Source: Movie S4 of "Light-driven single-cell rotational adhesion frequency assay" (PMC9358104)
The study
The authors use two focused laser beams (785 nm for optical trapping, 532 nm to heat a light-absorbing gold-coated substrate) to hold and exert a torque on single cells in a microfluidic chamber, and study how cell surface receptors bind ligands fixed to the substrate.

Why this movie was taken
It is one of several example recordings of a targeted cell under the two lasers. The text introduces it with yeast cells on a substrate coated with concanavalin A, which binds mannosides on the cell surface; the strain, and whether blocking sugar was added, are not stated for this movie. It is a single-panel optical (camera) image without a fluorescent marker, seen through the microscope. The lasers are focused on the substrate; the small yellow spot in the frames is not labelled. Scale bar 5 µm. A printed clock reads 39:983 in the last frame, probably seconds:milliseconds; that frame is otherwise black and the first frame shows no clock.

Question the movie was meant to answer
How does a single cell behave over time when held by the lasers close to the coated substrate?

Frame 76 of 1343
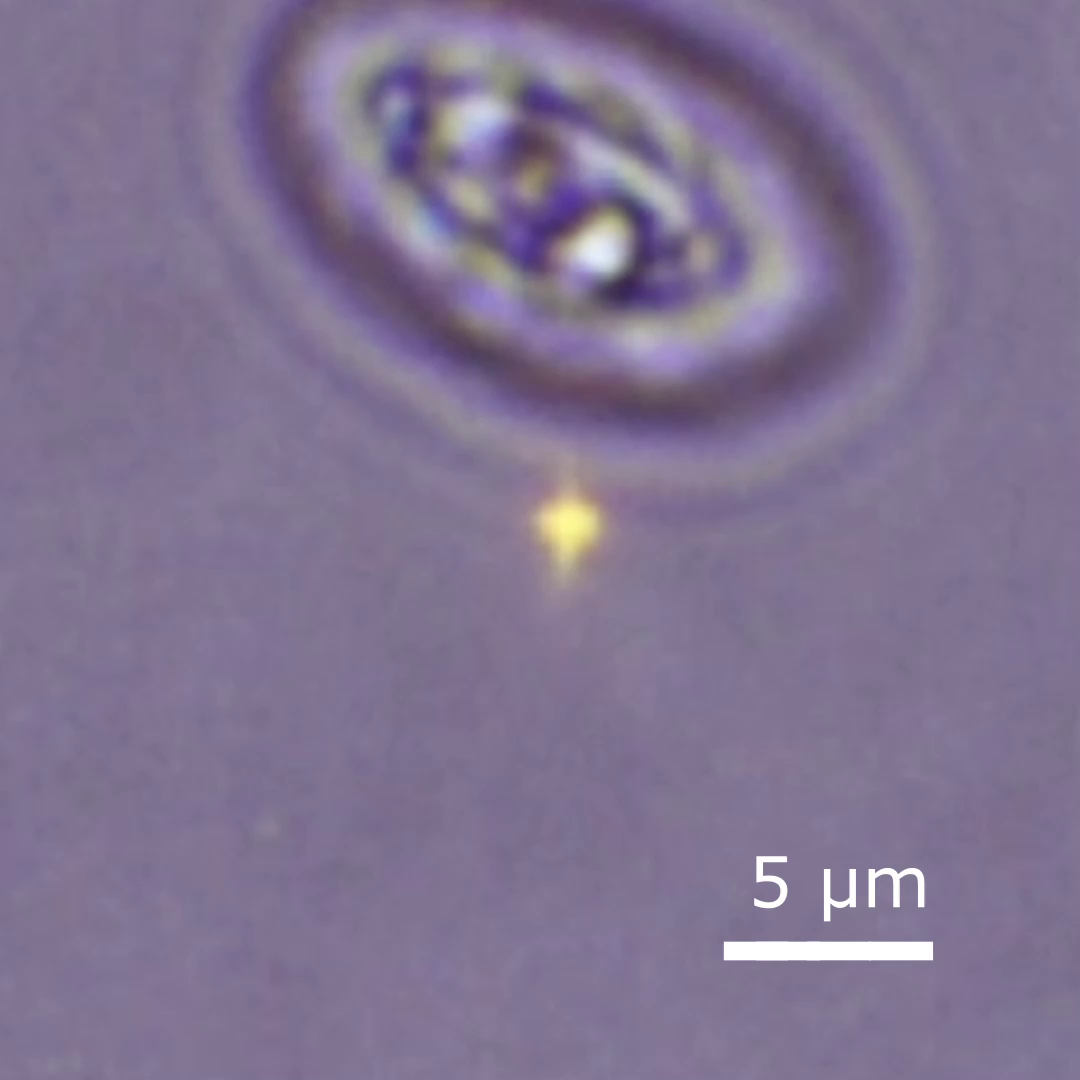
The system is a single cell, probably a yeast, near a gold-coated surface carrying concanavalin A. The file's title calls this recording continuous rotation in real time. A yeast's stiff wall is covered in mannoproteins, and their mannose chains are what this lectin binds. Each bond is weak and reversible, so whether the cell sticks depends on how many mannosides meet lectin, and for how long. The 785 nm beam is meant to hold the cell, while the 532 nm beam heats the gold and sets up local temperature gradients that help turn it. If the cell rolls about an axis lying along the surface, fresh patches of wall keep coming round to the lectin; spin in the plane alone would keep much the same patch facing it. Continued rolling would therefore mean that bonds fail to form or break under the torque, whereas a stalled roll would suggest adhesion.

At this moment the cell is intact and elongated. Its granular interior, with one highly refractile body, probably reflects vacuole, lipid droplets and other organelles, and that body could serve as a landmark for rotation. The broad ring around the cell is at least partly a diffraction fringe, so the wall's exact edge and the cell's true size are uncertain. The bright spot, possibly light from a laser focus, lies just outside the cell's long flank, so the trap has not yet captured the cell. One frame cannot show whether the cell is free, rotating or bound.

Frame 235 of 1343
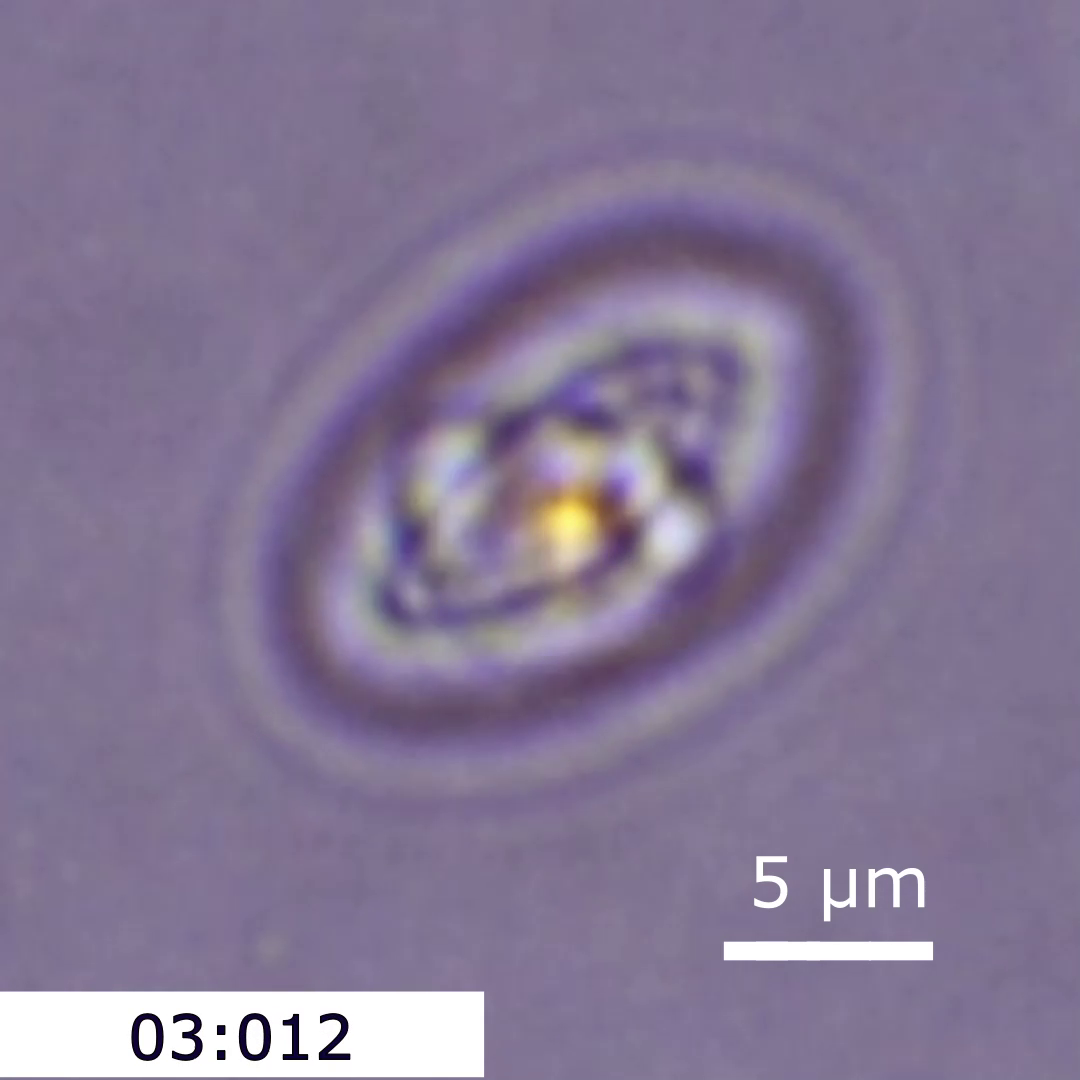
The cell is captured and at once starts to roll about its long axis, with spin in the plane following about a second later. Before capture it only translates: its interior keeps the same pattern while it moves toward the spot, covering the last 4–5 µm in about 0.6 s, so the earlier frame did catch it before trapping. An optical gradient force and heat-driven flow could both pull it in. The printed clock starts as the spot comes to lie within the outline.

From that moment the refractile bodies cross from flank to flank and return to the same places about every 1.0 s. The whole interior repeats in one order without running backwards, so this is a full roll in one direction rather than rocking. For the first 0.9 s the long axis turns only about 10°; it then swings counterclockwise by roughly 50° in 2.1 s, about 25° per second, far too steadily for thermal jostling.

Rolling brings fresh mannosides past the lectin on every turn. No stall is visible, so any mannoside–concanavalin A bonds are too few or too short-lived to stop this torque.

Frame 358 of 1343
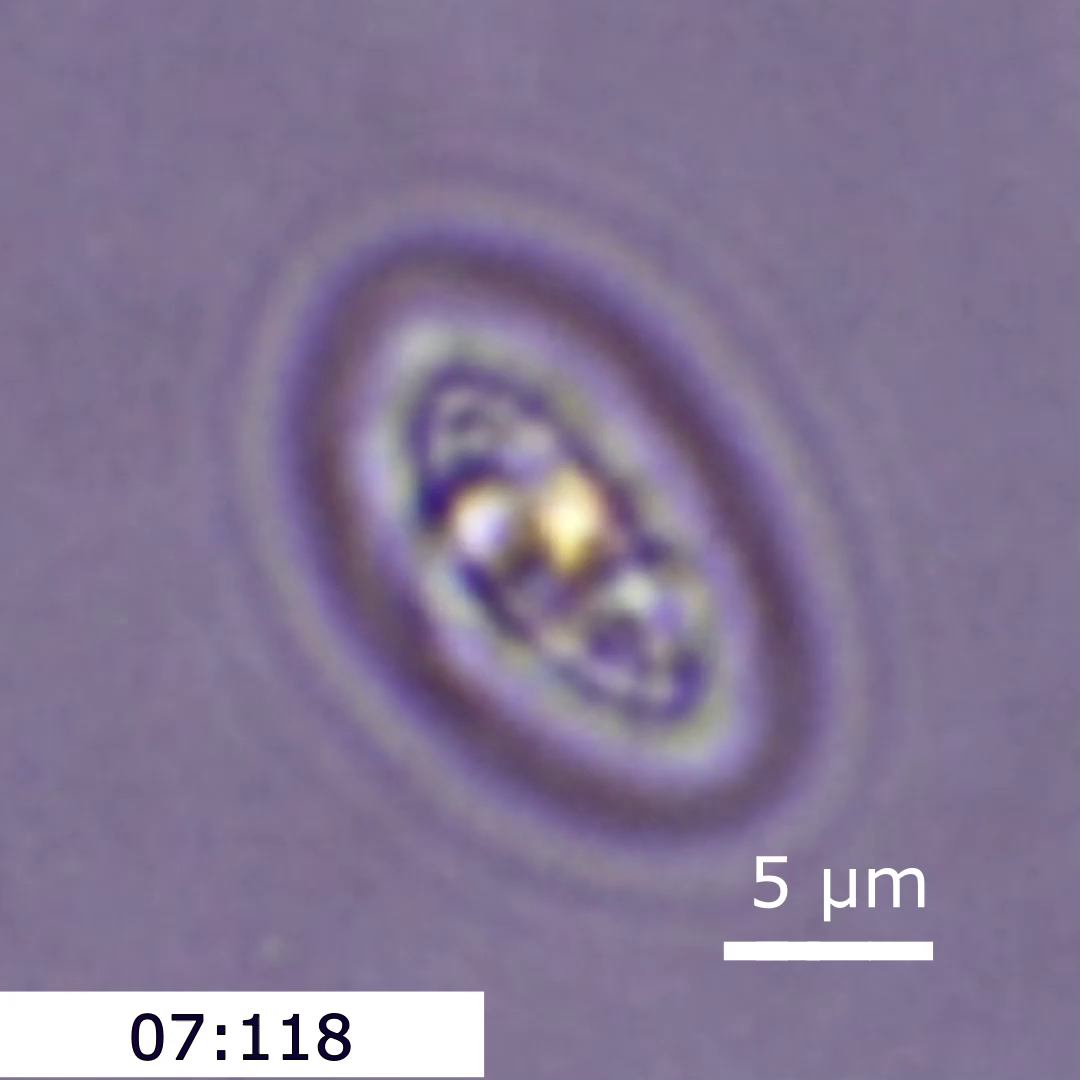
The cell keeps rolling and spinning under the lasers, so adhesion still has not overcome the torque. Its long axis swings counterclockwise by roughly another 90°, at about 25° per second as before until 6.5 s, and then nearly stops over the last 0.6 s. The cell stays over the bright spot and nothing suggests a tether about which it pivots, though brief bonds could form and break unseen.

The roll continues throughout. Its pattern of refractile bodies returns every 0.9 s or so between 3.5 and 5.5 s, and still about every 1.0 s as the spin dies away. Organelles are therefore carried round with the wall, and the stalled spin does not mark a stuck cell.

The spot sits about 0.6–0.8 µm to one side of the cell's long axis, and this offset turns with the cell. In other work, a heating spot placed about 0.5 µm to one side on gold nano-islands made yeast roll about the long axis through heat-driven surface flow (PMC13381599), so a similar lopsided flow probably drives the roll here. It sweeps new mannosides over the lectin, leaving each patch little time to bind.

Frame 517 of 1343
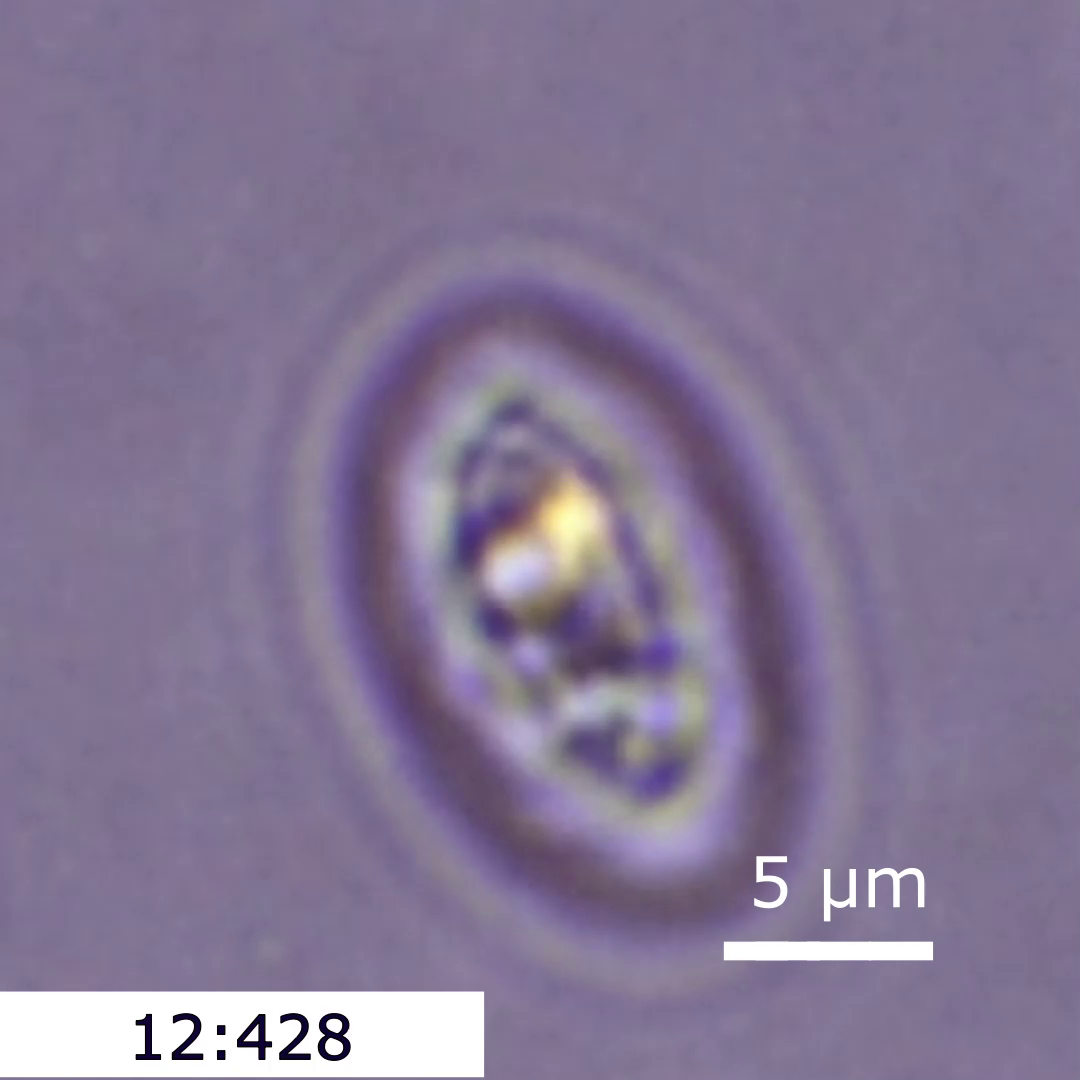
The cell's spin in the plane creeps to a halt and then reverses sharply, while it keeps rolling. Its long axis turns about 15° further counterclockwise, mostly by 8.8 s, and then stays within a few degrees for nearly 3 s. From about 11.5 s it swings roughly 30° clockwise within a second, and over the same time the cell slips lengthwise by about 2 µm, leaving the spot toward one end.

The refractile bodies keep their cycle during the pause, returning about every 1.1 s between 8 and 10.5 s and about every 1.0 s around the reversal. The roll slows slightly but never stops. In companion recordings of the same study, an adhering cell freezes its interior for seconds, even while its long axis still swings. This pause in the plane therefore does not look like attachment.

A few mannoside–concanavalin A bonds could have resisted the swing, then broken and let the cell recoil. More simply, the elongated cell may have reached an orientation where the optical and heat-driven torques balance, then lost it. The reversal alone does not prove binding.

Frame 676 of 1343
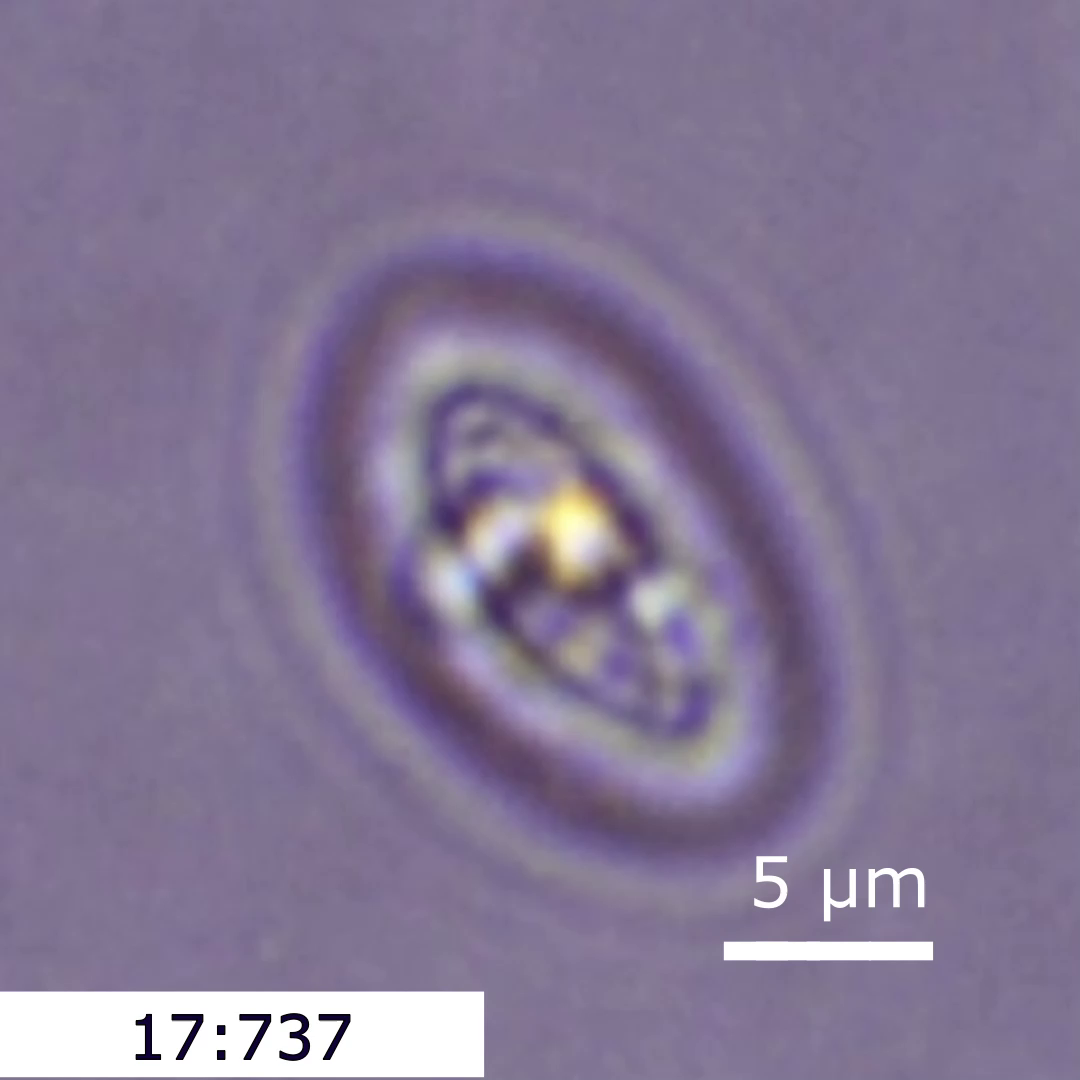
The cell recentres over the spot and settles near one orientation in the plane, yet its roll does not slow. Its long axis swings counterclockwise by about 25° between 12.6 and 13.8 s, undoing most of the clockwise kick. It then wavers within roughly 10° for about 4 s, a time in which the earlier spin would have carried it about 90°. Within this pause it slips back clockwise by around 10° more than once, each time as the cell slides about 1 µm lengthwise, like weak versions of the kick.

The refractile bodies return to the same places every 1.0–1.05 s throughout, so the cell makes about five turns about its long axis while its heading hardly changes. Views about one turn apart can make the interior look nearly still, but it is not.

This sustained roll argues against growing mannoside–concanavalin A adhesion as the cause of the pause. The elongated cell has probably settled into an orientation where optical and heat-driven torques in the plane nearly balance, while the torque that drives rolling persists.

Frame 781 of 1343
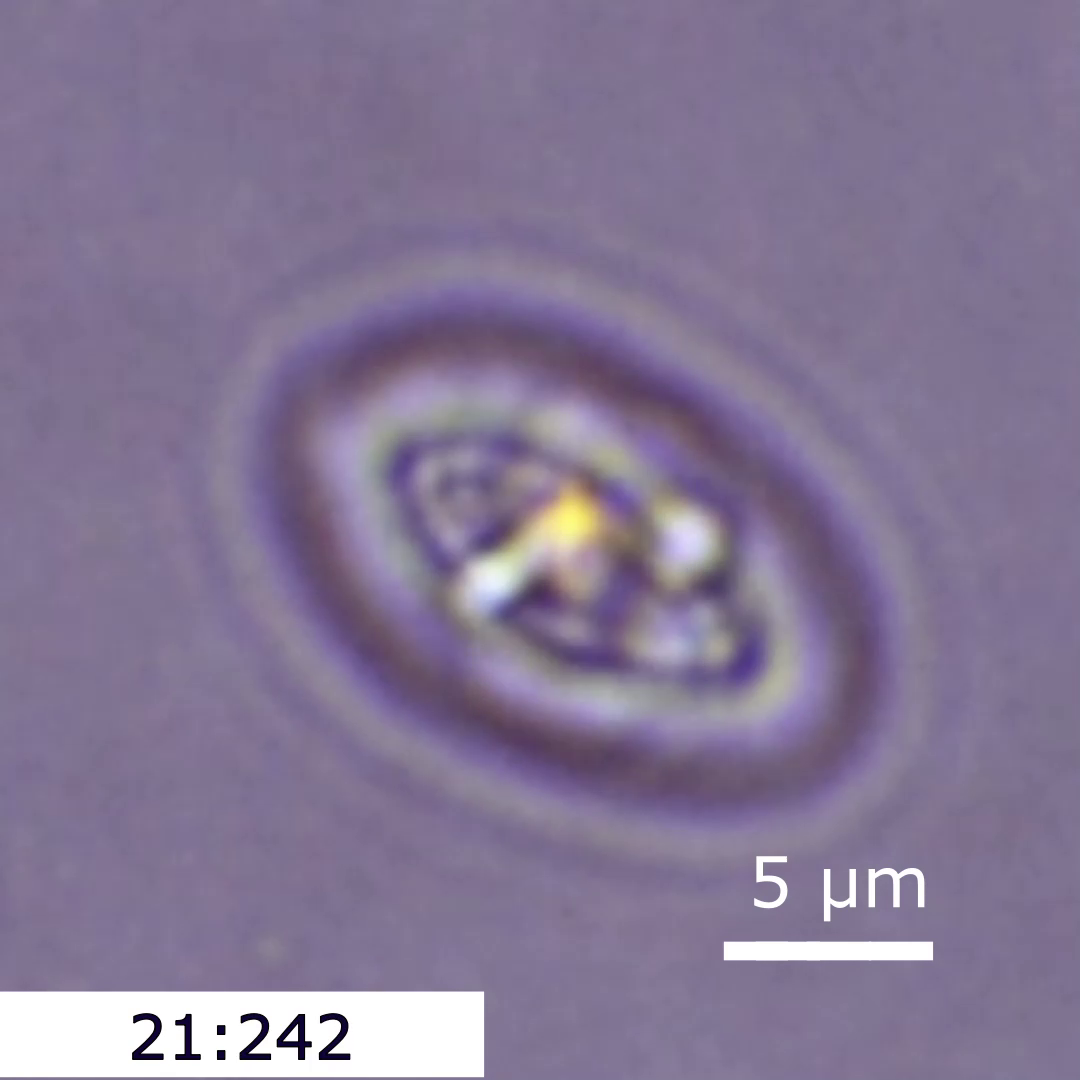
The cell is still rolling about its long axis, so it has not adhered firmly. The refractile bodies alternate between two arrangements, each body keeping its place along the cell while it swaps to the opposite flank, as a half-turn of the whole cell would produce. The pattern recurs about every 1.0 s at first, every 1.1 s from about 18.5 to 20.5 s, and every 1.0 s again by 21 s, always in the same order.

The in-plane pause also gives way, with the long axis creeping counterclockwise by about 25° in 3.5 s, well below the initial rate. The slower 1.1 s roll comes as the axis returns to the heading it held at 8–10.5 s, when the roll had the same period. The driving torque probably depends on heading, which explains the slowing better than passing adhesion does.

The cell stays centred near the spot. A cell gripping the substrate would tend to travel as it rolled, so its wall is probably slipping against the lectin or separated from it by a thin fluid gap. Brief mannoside–concanavalin A bonds remain possible.

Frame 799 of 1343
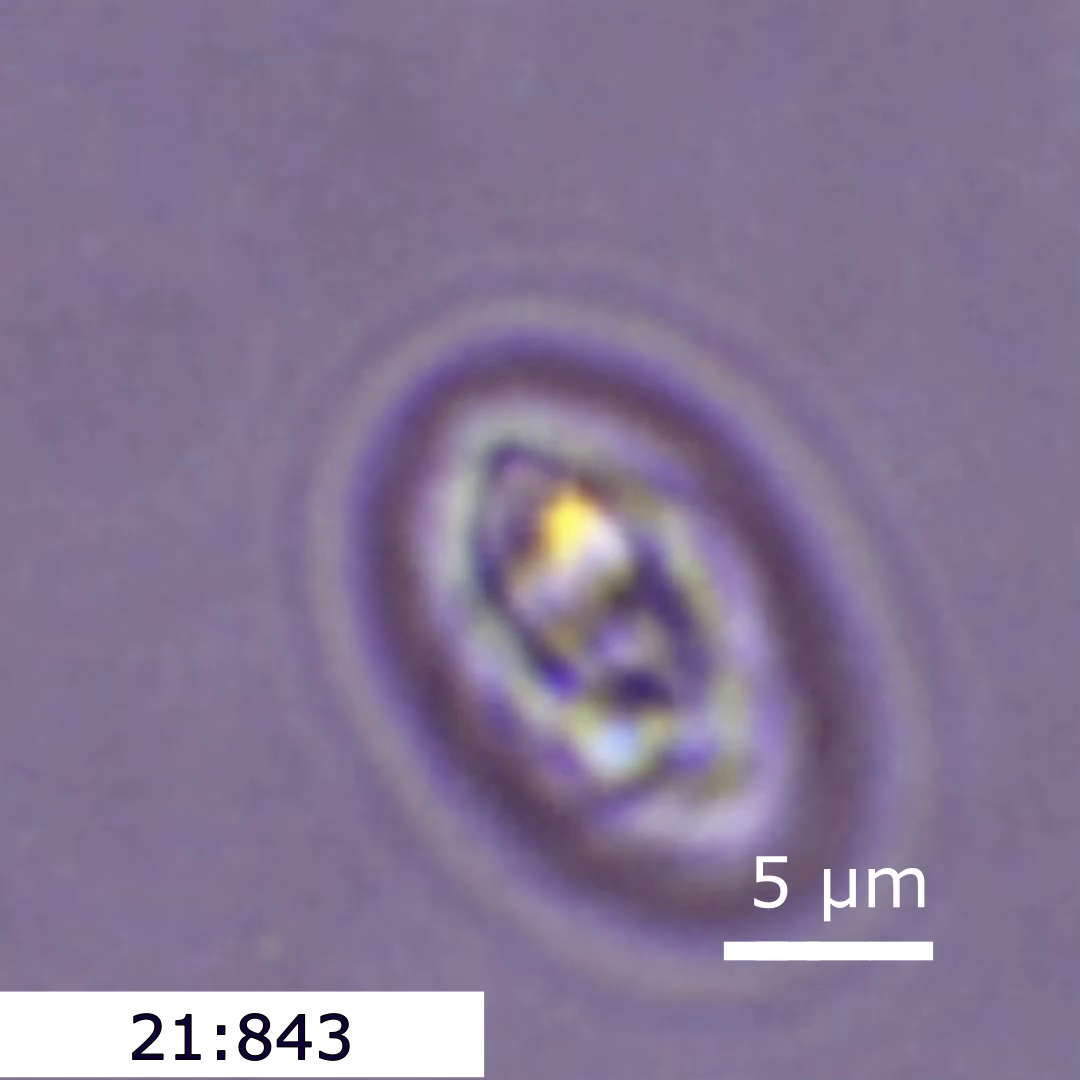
The cell, until now held centrally, abruptly reverses its spin. It first slips lengthwise by more than 1 µm in about 0.3 s while its long axis hardly turns. The axis then swings roughly 25° clockwise in the next 0.3–0.4 s as the slip reaches about 2.5 µm, leaving the spot near one end. This resembles the kick at about 11.5 s: both begin from nearly the same heading and the cell slides toward the same end. The repeat favours a recurring instability of an elongated, unevenly refractile cell, whose balance of optical and heat-driven forces probably shifts as it turns. Repeated rupture of mannoside–concanavalin A bonds remains possible.

Rolling goes on through the reversal. Two refractile bodies swap flanks in opposite directions in about half a second, each keeping its place along the cell, and one then starts back. That is half of a turn of about 1.0 s, so the slip neither stops nor releases the roll.

A rolling cell gripping the lectin should travel sideways, across its long axis. This one slides lengthwise, so its wall is probably not firmly bonded.

